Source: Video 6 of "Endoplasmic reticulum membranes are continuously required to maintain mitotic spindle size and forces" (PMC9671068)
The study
The authors microinject proteins into living Drosophila syncytial embryos, where many nuclei divide in a shared cytoplasm, to interfere with the endoplasmic reticulum (ER) during mitosis and test whether the ER matters for the mitotic spindle.

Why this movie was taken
It compares a control embryo (left, "+ Buffer") with one injected with cytATL (right, 60 mg/ml), the cytosolic domain of the ER fusion protein atlastin, used as a dominant negative to block ER membrane fusion. Both embryos were first injected with UbcH10 C114S, a dominant-negative protein that arrests them in metaphase, mixed with labelled tubulin. Green: ER (ERsp-EYFP-KDEL, in the ER lumen). Red: chromosomes (H2B-mRFP1). Magenta: spindle microtubules (Alexa Fluor 647 tubulin). Spinning disk confocal. The clock (min:s) counts from the buffer or cytATL injection and runs 00:00 to 09:00, 19 frames, about 30 s apart (the caption says 2 per second, which does not fit the clock). Scale bar 10 µm.

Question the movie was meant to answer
Do the ER and the spindle in metaphase-arrested embryos differ over time after cytATL compared with buffer, and if so, how and where?

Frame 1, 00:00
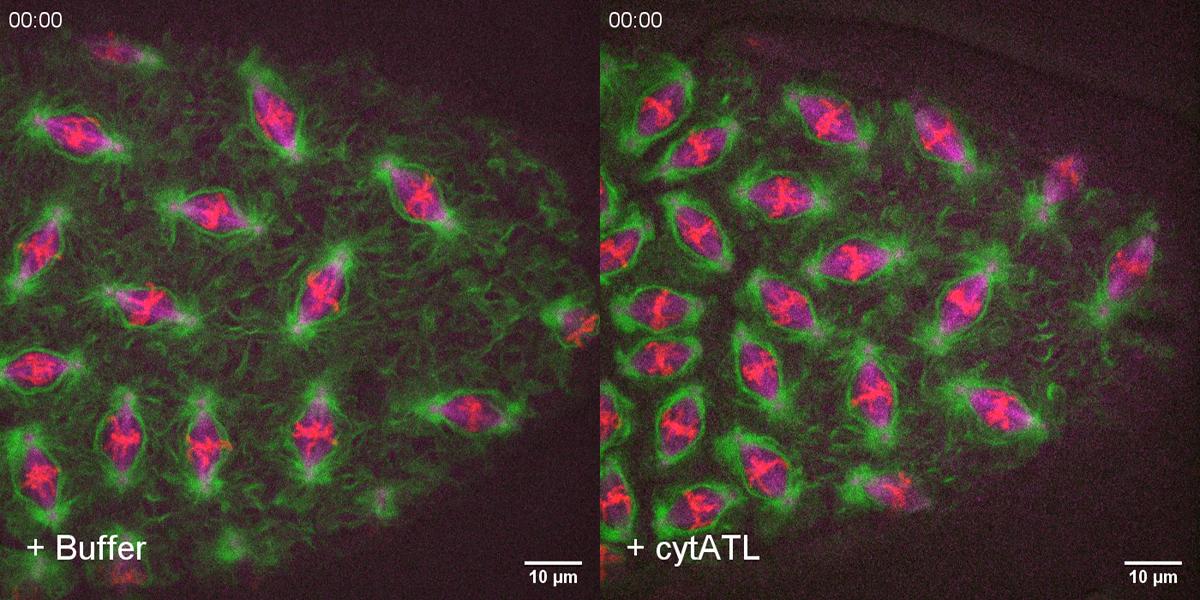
In this syncytial fly embryo, many spindles share one cytoplasm without cell membranes fully separating them, and each is wrapped in its own ER. Fly mitosis here is semi-closed: in other work, the nuclear envelope opens mainly near the poles while ER membranes persist around the spindle as a "spindle envelope". Tubulin forms the spindle and H2B marks the chromosomes it holds. UbcH10 C114S blocks the ubiquitination that lets APC/C trigger cyclin B and securin destruction, so the spindles should stay in metaphase, giving time to perturb the ER without the cycle moving on. Atlastin is a GTPase that tethers and fuses ER membranes; its soluble cytosolic domain should engage endogenous atlastin unproductively, testing whether ongoing fusion maintains this ER and whether the spindle depends on it.

At time zero both embryos look arrested and intact. Spindles are bipolar, with chromosomes massed mid-spindle, some arms straying, and no anaphase separation. Lumenal ER outlines each spindle as a nearly continuous rim, gathers at the poles with short strands radiating from it, probably along astral microtubules, and extends through the cytoplasm between spindles. The embryos do not start identical. Centrosomal tubulin spots lie about 15 µm apart in both, but in the cytATL embryo many already sit just beyond a shorter, plumper spindle body, and spindles are more closely packed, perhaps a later cycle or another region. Each embryo is best compared with its own start.

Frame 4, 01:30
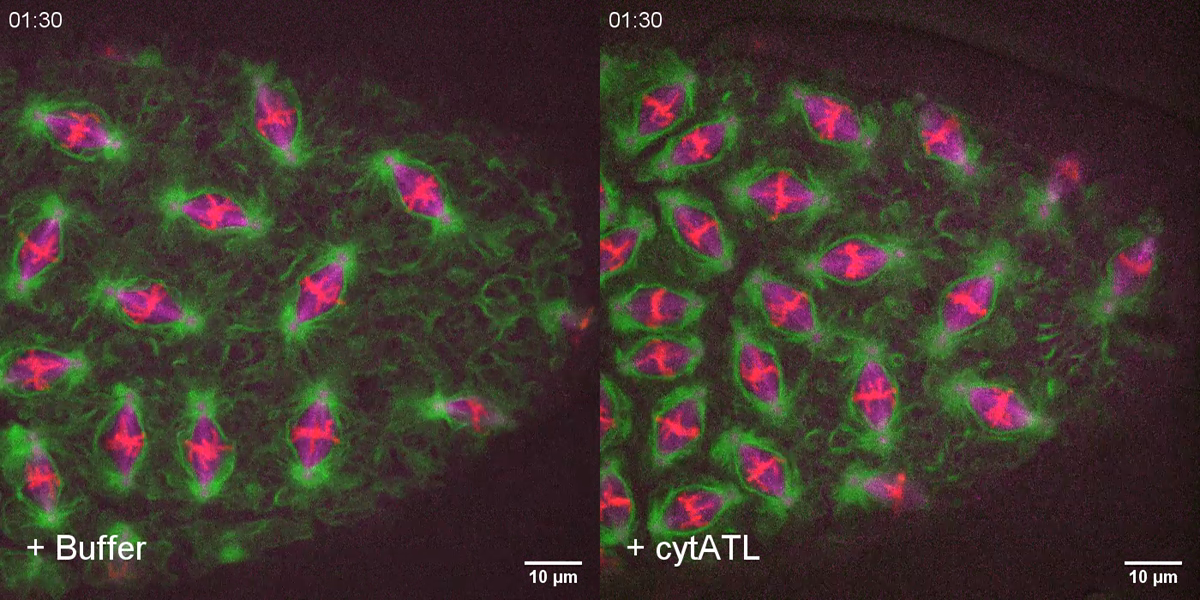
Both embryos hold their metaphase arrest, and 90 s after injection cytATL has no clear effect on the spindles. Tubulin still forms tapered bipolar spindles of about the same length in each embryo, and no sister chromatids separate, as expected if UbcH10 C114S keeps APC/C from releasing anaphase. The arrest is not static, though: in many spindles of both embryos the H2B mass looks more ordered, with a bar across the equator and arms along the spindle axis. Kinetochore forces are probably still aligning chromosomes, although slight shifts in focus could contribute.

The ER also keeps its overall organisation. Its lumen still outlines the spindles and gathers at the poles in both embryos, while strands between spindles rearrange, forming more curved segments and loops in the peripheral cytoplasm of the buffer embryo. The cytATL rims persist, so any loss of fusion has not yet visibly dismantled the envelope; the inhibitor may still be spreading, or existing membranes may outlast a brief block. Several spindles at the embryo margins fade probably because they leave the focal plane.

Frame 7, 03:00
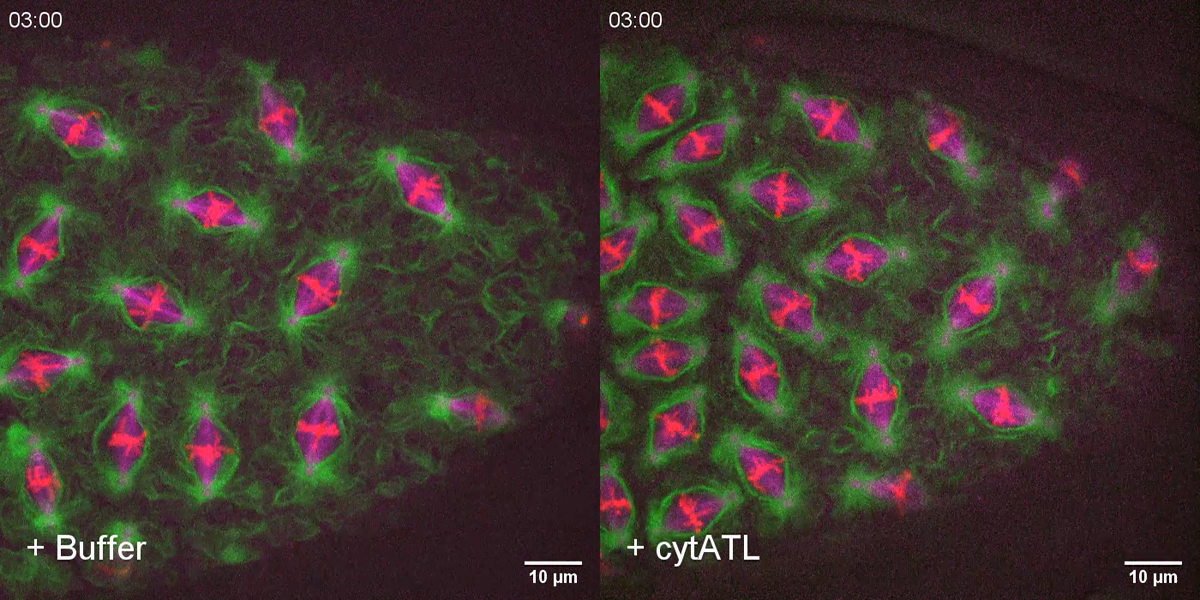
The two embryos begin to differ subtly in how the ER is arranged around the spindle poles, while both stay in metaphase arrest. In the buffer embryo, lumenal ER keeps fanning out from many poles as distinct strands that shift and re-form, clear from 02:30. Membranes are probably being drawn along astral microtubules, although the tubulin signal does not resolve these asters. Around several cytATL poles, the short strands seen at the start have blurred into haze. Blocked fusion could stop strands being renewed, but closer spindle packing and a different focal depth could also contribute. Between spindles the strands have thinned out by a similar amount in both embryos, so that loss cannot yet be put down to cytATL.

The spindle envelope still surrounds most cytATL spindles, so 3 min of exposure has not dismantled it. Tubulin remains bipolar, with no clear collapse or consistent change in length. Several chromosome sets in both embryos show a sharper equatorial bar, consistent with continuing alignment, and sister chromatids do not separate. Any effect on the spindle is therefore not yet evident.

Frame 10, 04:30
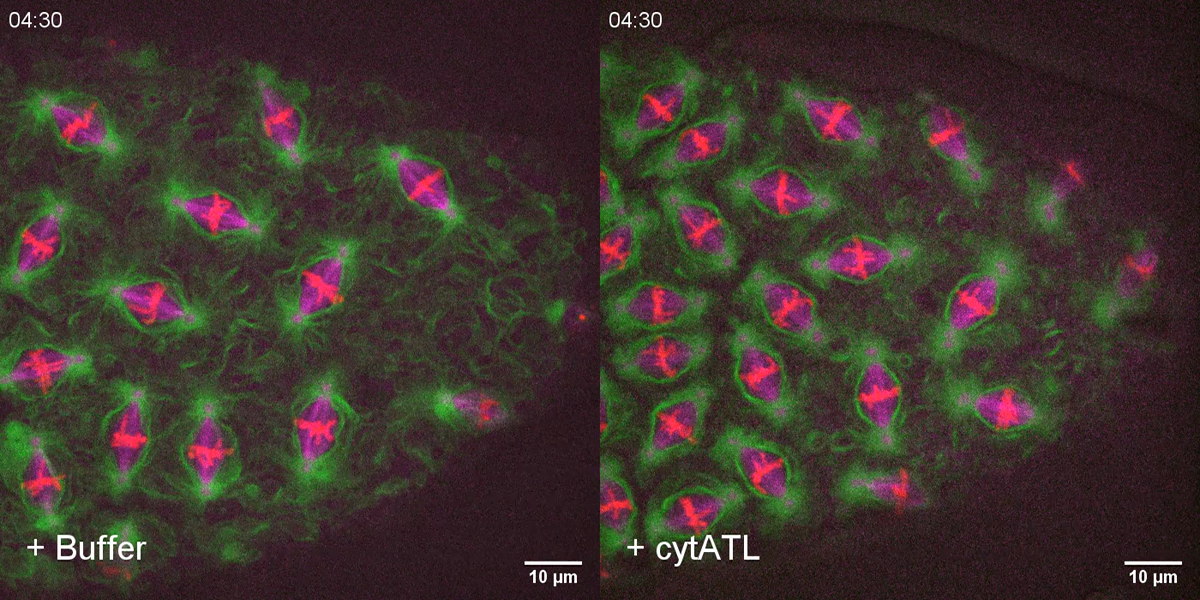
The main divergence is now in the cytoplasmic ER between spindles, while the spindle apparatus holds steady in both embryos. In the cytATL embryo, lumenal ER between the spindles has lost most of its longer strands: profiles over 5 µm are now about a fifth as dense as at the start, against about half in the buffer embryo, where the loss has stopped. The short bars, arcs and rings that remain stand out because the rest has gone; they have not multiplied, and the bars toward the embryo's end were there at time zero. This would fit tubules that keep breaking or retracting without being rejoined by atlastin, but pieces below the resolution limit cannot be seen, and single optical sections cannot tell vesicles from curved sheets or tubules cut across.

The cytATL spindle envelope persists as a rim, perhaps because its membranes turn over more slowly or need less fusion. In the buffer embryo, one spindle's rim now stands away from the tubulin as a small pocket beside a pole. Tubulin stays bipolar at similar length, and the H2B bars remain equatorial with arms shifting slightly, so metaphase arrest holds and no spindle defect is evident yet.

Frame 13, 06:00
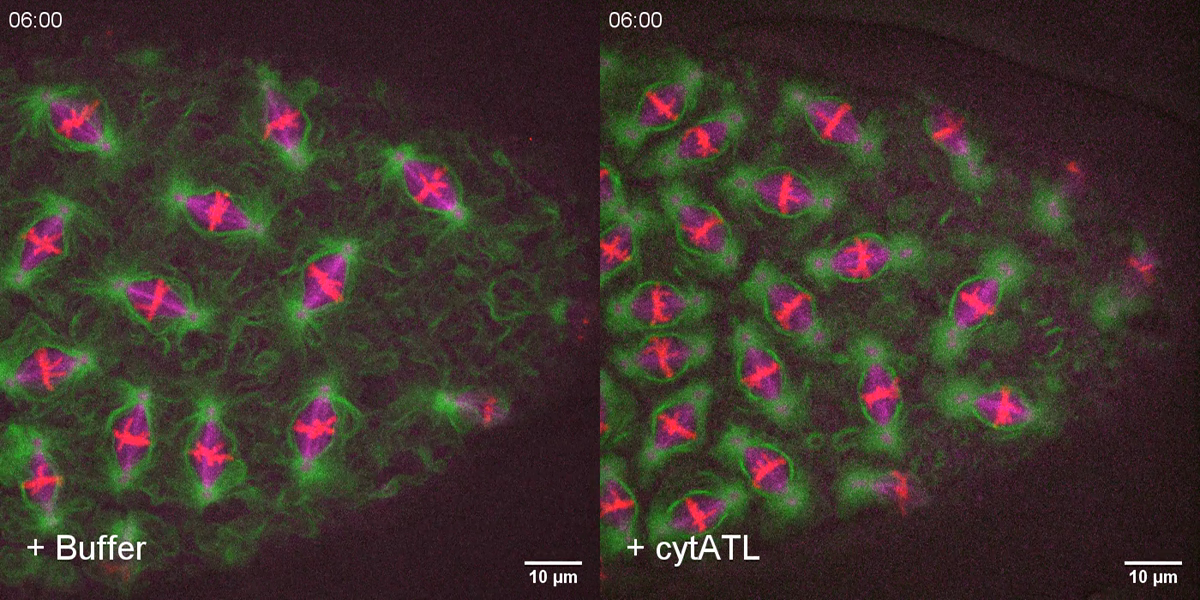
The cytATL embryo's polar ER now diverges clearly from the control: around many poles, lumenal ER forms rounded, hazy clouds that have spread outward from the centrosome, while the cytoplasm between spindles keeps few strands of any length. Membrane probably stays at the poles by attachment to astral microtubules, which can hold ER there largely without dynein in other fly work (PMC6932760, PMC6713755), but without fusion the pieces may not join into extended tubules or sheets. The haze could equally be fine membrane below the resolution limit. In the buffer embryo, strands still radiate from the poles and the pocket in one spindle's envelope swells, so prolonged arrest alone does not produce these clouds.

The spindle envelope persists around most cytATL spindles. Their tubulin is now starting to shrink: from about 05:00 the spindle bodies become slightly narrower and lose roughly a tenth of their area in section, while the centrosomal spots stay in place and a few look paired. The change is still small, and buffer spindles have trimmed their ends a little too. H2B bars keep sharpening in both embryos and sister chromatids stay together, so the arrest holds.

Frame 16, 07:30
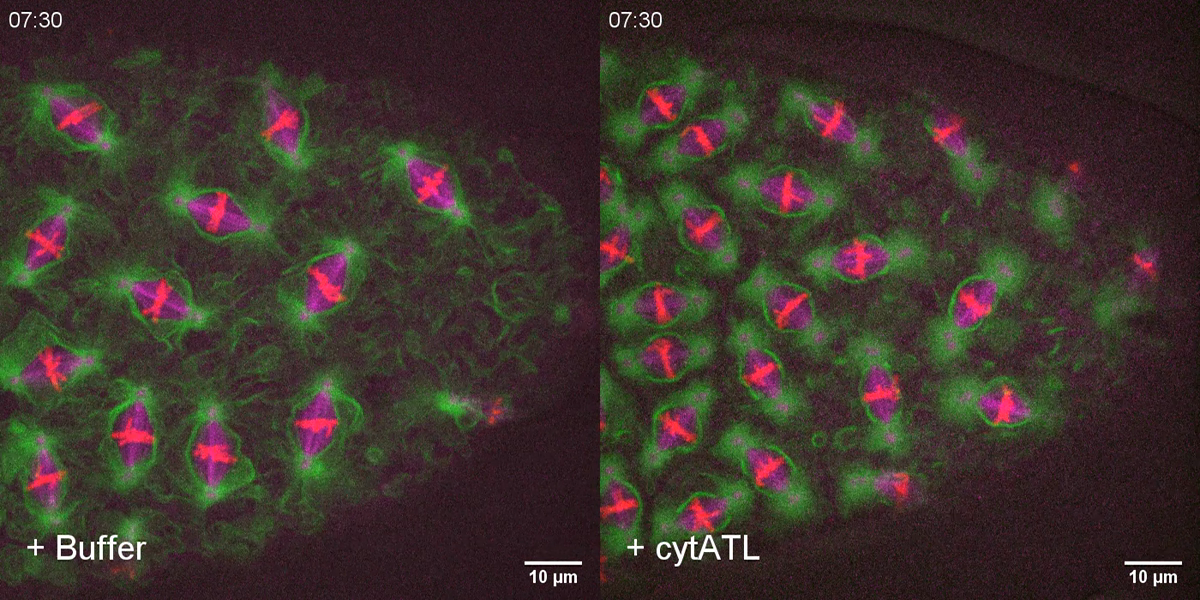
The ER difference between the embryos is now mostly sustained, and the cytATL spindles are responding. Lumenal ER stays in broad, hazy clouds centred on the poles, and the cytoplasm between spindles keeps only scattered short bars and rings. Inside their thin rims, the tubulin bodies of most cytATL spindles have shortened by about a tenth since the start and narrowed too, leaving blunter ends. The poles have not moved in to match: centrosomal spots stay about 14.6 µm apart inside the clouds, so a dim gap widens between each spot and its spindle end. The spindle is probably losing microtubules at its ends or coming loose from its centrosomes. Its rim has also drawn in slightly, so the envelope may be confining the spindle or following it.

The buffer embryo keeps remodelling its ER: strands near the poles shift and bend, the pocketed envelope bulges further, and from about 06:30 a neighbour's rim arches away from its spindle. The tubulin beneath keeps its width and tapered ends, so the envelope can move off the spindle without visibly deforming it. Extra membrane joining by fusion could feed the bulges, but this is a guess. Chromosome arms only shift around the equatorial bar in both embryos, so arrest holds.

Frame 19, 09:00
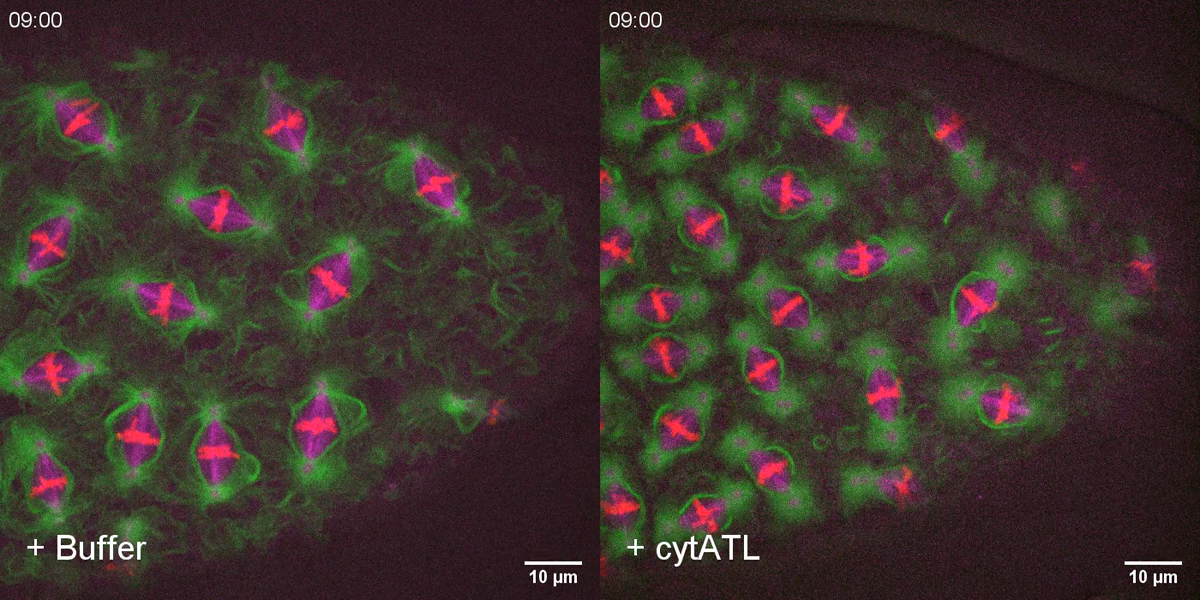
The cytATL spindles go on shrinking inside a persistent ER rim. Their tubulin bodies now average about 10.6 µm, nearly a fifth shorter than at the start, and about an eighth narrower, with a quarter less area in section. Centrosomal spots still lie about 14.4 µm apart, so the poles have not been drawn inward; the gap between spot and spindle end has roughly doubled to 2 µm. Loss of outward pull on the centrosomes would bring them closer, so the fault more likely lies in the spindle ends, their link to the centrosomes, or the space and material inside the envelope. The rims are shorter and rounder, and lumenal ER stays in hazy clouds around the spots, with isolated bars and rings between spindles.

Continued arrest lets the buffer embryo's envelope keep remodelling: beyond the earlier bulges, ER rims lift away from further spindles deeper in the embryo, on both sides of some by 09:00. The tubulin inside stays tapered and as wide as before, with only slightly trimmed ends, so neither long arrest nor a loosened envelope by itself gives the cytATL shape. Continuing membrane supply, perhaps through fusion, could feed this surplus. H2B bars are tight and sister chromatids remain together in both embryos, so the shrinkage is not mitotic exit.

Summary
In this syncytial embryo, lumenal ER wraps each spindle, gathers at its poles and spreads between spindles. UbcH10 C114S blocks APC/C-driven anaphase, and both embryos stay in metaphase for 9 min: H2B masses tighten into equatorial bars and sisters do not separate.

With buffer, ER strands keep reshaping and radiating from the poles. One envelope pockets outward by 04:30, a neighbour's from 06:30, and more by 09:00, over spindles that stay tapered and equally wide.

With cytATL, polar strands blur by 03:00. By 04:30 most long strands between spindles are gone, without any rise in short pieces, and from 06:00 ER forms hazy clouds at the poles. Lost fusion probably leaves membrane fragmented but still held by astral microtubules. From about 05:00 the spindles inside the persisting envelopes shrink, from about 12.8 to 10.6 µm long and 4.9 to 4.3 µm wide, while centrosomal tubulin spots stay 14–15 µm apart out in the clouds.

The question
Yes, the embryos differ in both. The ER changes first: long strands and polar fans persist with buffer, whereas cytATL leaves polar clouds and sparse fragments between spindles, subtle at 03:00, clear at 04:30 and strong from 06:00.

The spindle follows, slightly at 06:00 and plainly at 07:30–09:00. Nearly every cytATL spindle measured shortens and most narrow, and the gap between spindle end and centrosomal spot roughly doubles to 2 µm. Buffer spindles trim their ends by about 5–10% but keep their width. Bipolarity and arrest hold in both.

This is one embryo per condition, in single sections, and the cytATL spindles began with shorter bodies and a small gap at the poles. Companion movies of the study show the same polar clouds in a less crowded cytATL embryo, and short spindles with offset centrosomal spots in another, so packing alone is unlikely to explain them. The order of events suits ER acting on the spindle, but a direct effect of cytATL remains possible.

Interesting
1. The spindle shrinks from its ends while the centrosomes stay put, which argues against simple loss of outward pull. Polar ER may help couple centrosomes to spindle ends, or too much of it may hinder them: in Rab1-depleted fly embryos, excess ER at the poles goes with short spindles and weak centrosome recruitment (PMC10690056). A contracting envelope could also confine the spindle, but rim and spindle shrink together, so cause and effect are unresolved. I am confident of the shrinkage, unsure of the cause. Test with a centrosome marker, 3D distances and a fusion-blocking control: cytATL unable to bind GTP.

2. Control envelopes bulge during prolonged arrest, while cytATL envelopes here become shorter and rounder. Fusion may deliver membrane to the envelope, but a companion movie shows small loops on some cytATL envelopes, so the contrast is not absolute. Test by photoactivating lumenal ER near the poles and following its entry into the envelope, and by cutting bulging envelopes with a laser.

3. ER still collects around cytATL centrosomes despite losing strands, so gathering may not need a continuous network. I am fairly sure of the clouds, but not that they are vesicles; in fly muscle, loss of atlastin does break the ER lumen into separate pieces (PMC6876568). FRAP or FLIP would test lumenal continuity and electron microscopy membrane shape. Depolymerising microtubules would test retention, as would inhibiting dynein: it seems largely dispensable for Rtnl1 at embryo poles (PMC6932760), yet drives excess polar ER after Rab1 loss (PMC10690056).

